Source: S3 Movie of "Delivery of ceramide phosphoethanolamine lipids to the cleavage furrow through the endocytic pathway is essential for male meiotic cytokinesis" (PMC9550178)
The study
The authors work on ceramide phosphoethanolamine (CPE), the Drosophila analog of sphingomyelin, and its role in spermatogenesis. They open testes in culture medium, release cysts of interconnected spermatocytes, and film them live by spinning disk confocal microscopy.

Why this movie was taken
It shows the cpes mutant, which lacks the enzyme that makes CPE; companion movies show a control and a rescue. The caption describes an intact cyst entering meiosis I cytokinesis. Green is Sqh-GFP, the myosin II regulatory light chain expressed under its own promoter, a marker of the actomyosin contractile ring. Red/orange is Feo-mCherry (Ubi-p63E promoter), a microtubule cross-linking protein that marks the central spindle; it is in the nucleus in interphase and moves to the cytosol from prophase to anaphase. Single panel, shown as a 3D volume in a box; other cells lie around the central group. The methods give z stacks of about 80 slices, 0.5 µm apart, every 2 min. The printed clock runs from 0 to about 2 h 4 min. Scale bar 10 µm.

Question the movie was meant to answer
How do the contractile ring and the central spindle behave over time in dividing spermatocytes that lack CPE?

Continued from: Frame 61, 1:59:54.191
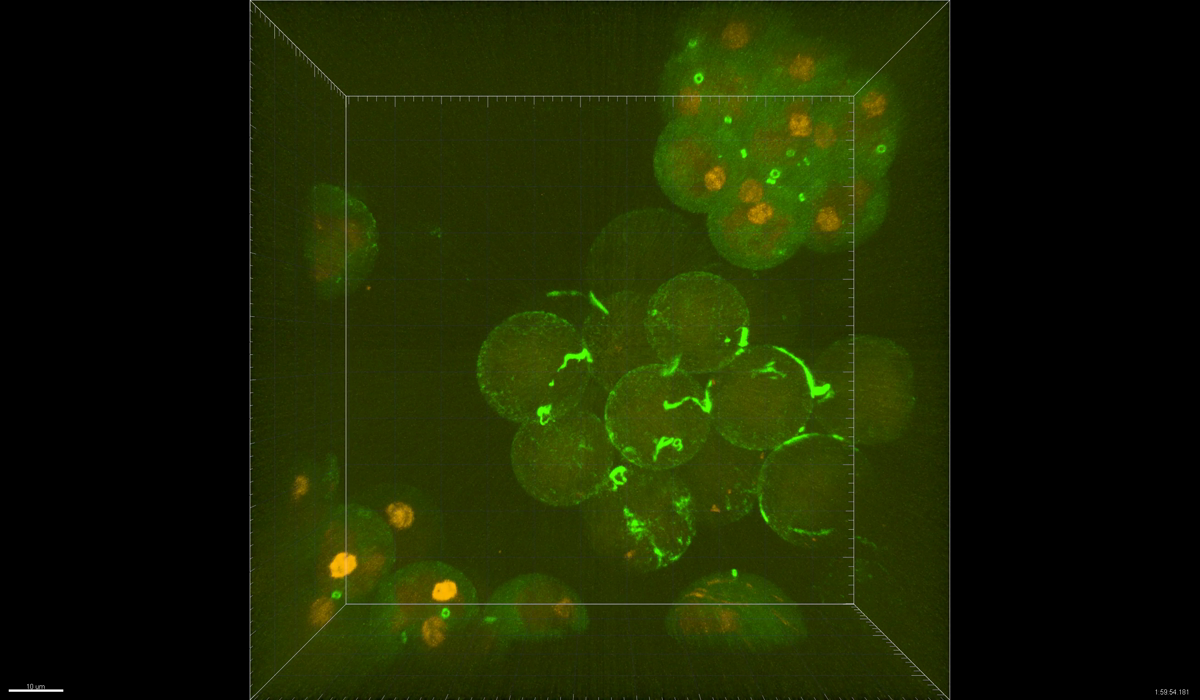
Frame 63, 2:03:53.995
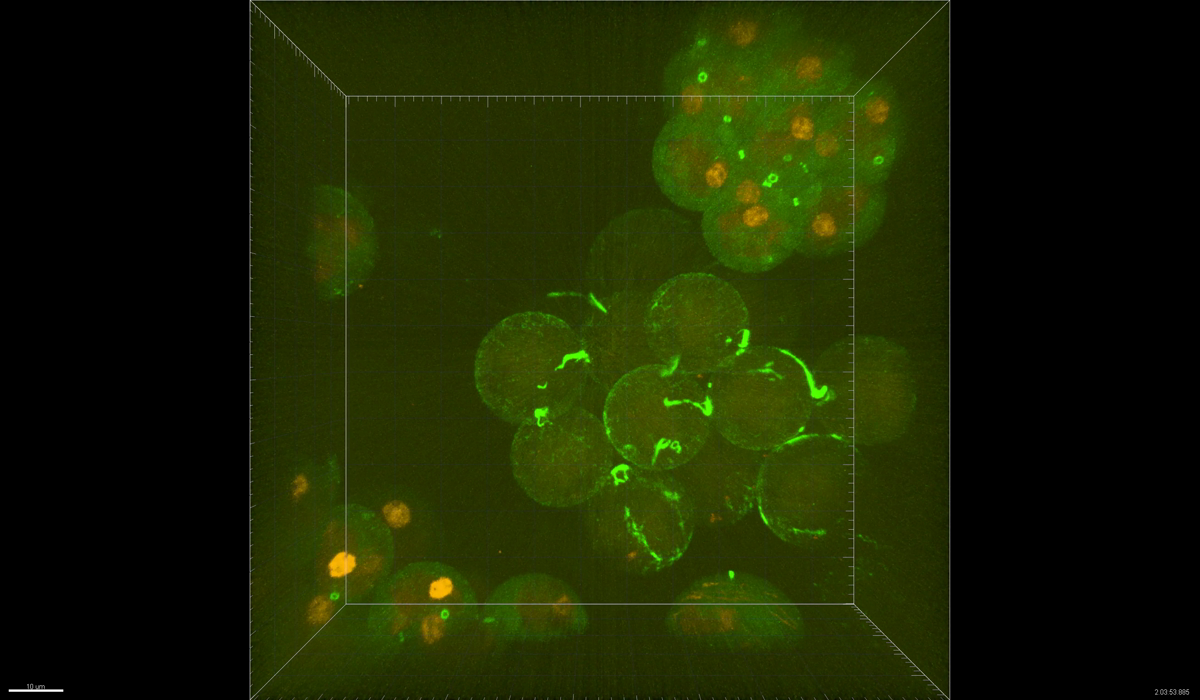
The cyst remains undivided, but the latest cell shows that leftover myosin can still organise without a central spindle. Its scattered Sqh patches first lined up along one side of the cortex, then thinned into a narrow strand that meets a fainter arc on the opposite side at the lower end, outlining an incomplete, tilted belt. Turning may have helped bring it into view. Probably residual actomyosin is sliding and cross-linking into alignment by itself. The belt still spans most of a rounded cell, has gaps at its upper end and has not tightened; only a small Feo spot lies nearby, with no midzone to position or sustain it.

Elsewhere, the bars, clumps and large open arcs barely change. These remnants are stable over minutes, but disconnected pieces cannot close a furrow. The movie thus ends with ring assembly possible without CPE, but stable spindle coupling and completed cytokinesis absent from this cyst.

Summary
In spermatocytes, Feo cross-links midzone microtubules into a central spindle, which normally signals to the equatorial cortex, where myosin II and actin form a constricting ring. This CPE-less cyst began in meiosis with diffuse Feo and scattered cortical Sqh. By 14 min most cells had Feo bundles, and by 22–28 min continuous Sqh hoops surrounded them; a late cell did the same at 34–42 min. Rings then contracted, but slowly: most of those measured lost only 10–20% of their length between 28 and 40 min, and the best one about 45% between 34 and 52 min. From about 32 min, Feo drew away from parts of the rim and clumped. The top cell's ring broke by 40 min and recoiled, and edge-on rings frayed or split by 44 min. Other rings thinned and widened; the best-constricting one reopened while still closed. Feo dispersed in most cells by about 62 min and in the late cell by about 84 min. Myosin persisted as bars, clumps and arcs until 2 h 4 min, in rounded cells with no completed furrow. Probably weakened membrane anchorage or signalling leaves the equator unable to hold tension.

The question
The movie answers the descriptive question clearly. Without CPE, central spindle and ring assemble in register, contract a little, then separate: Feo collapses inward while Sqh remains at the cortex (44 min). Rings stretch, slip or break (38–62 min), and none closes (2 h 4 min). In the companion control, rings halve in about 12 min with Feo packed inside them and end as small ring canals; the rescue cyst also closes its rings. The contrast therefore fits loss of CPE, though each is a single cyst. The causal question is only partly answered. In the top cell the ring broke where Feo had stayed longest, not where contact was lost first, and the best-constricting ring had Feo along only part of its rim, so lost contact alone does not predict failure. Membrane failure could release both: exocyst mutant spermatocytes also show minimal Sqh ring constriction, regression and rupture (PMC4631508), and COPII depletion frees rings from the membrane (PMC11050551). No membrane marker is present here to test that.

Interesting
1. The late cell started about 20 min behind its sisters, yet kept Feo for 45–50 min, close to roughly 40 min in sisters and in the control. Spindle lifetime may follow a cell-intrinsic exit clock, with constriction too slow to finish before the spindle goes. Feo fading in the interphase nuclei is too slow for bleaching to explain its loss. I am fairly sure of the timing, less of the cause. Test: time Feo loss against a cyclin B reporter in control and mutant cysts.

2. One ring shrank by almost half with little spindle contact, then widened while closed. Contraction may need little contact, whereas holding tension needs continuing Rho activity or membrane anchorage. I am confident of the size changes. Test: image a Rho sensor and anillin with a membrane marker, and cut rings by laser to measure tension.

3. Ring canals in the neighbouring interphase cyst stayed bright and compact throughout. Mature canals, and the mitotic divisions that made them, may tolerate CPE loss, or use another lipid or scaffold. I am confident they persisted, but their genotype-specific normality is untested. Test: compare canal number and septin, anillin and CPE-probe labelling across genotypes.

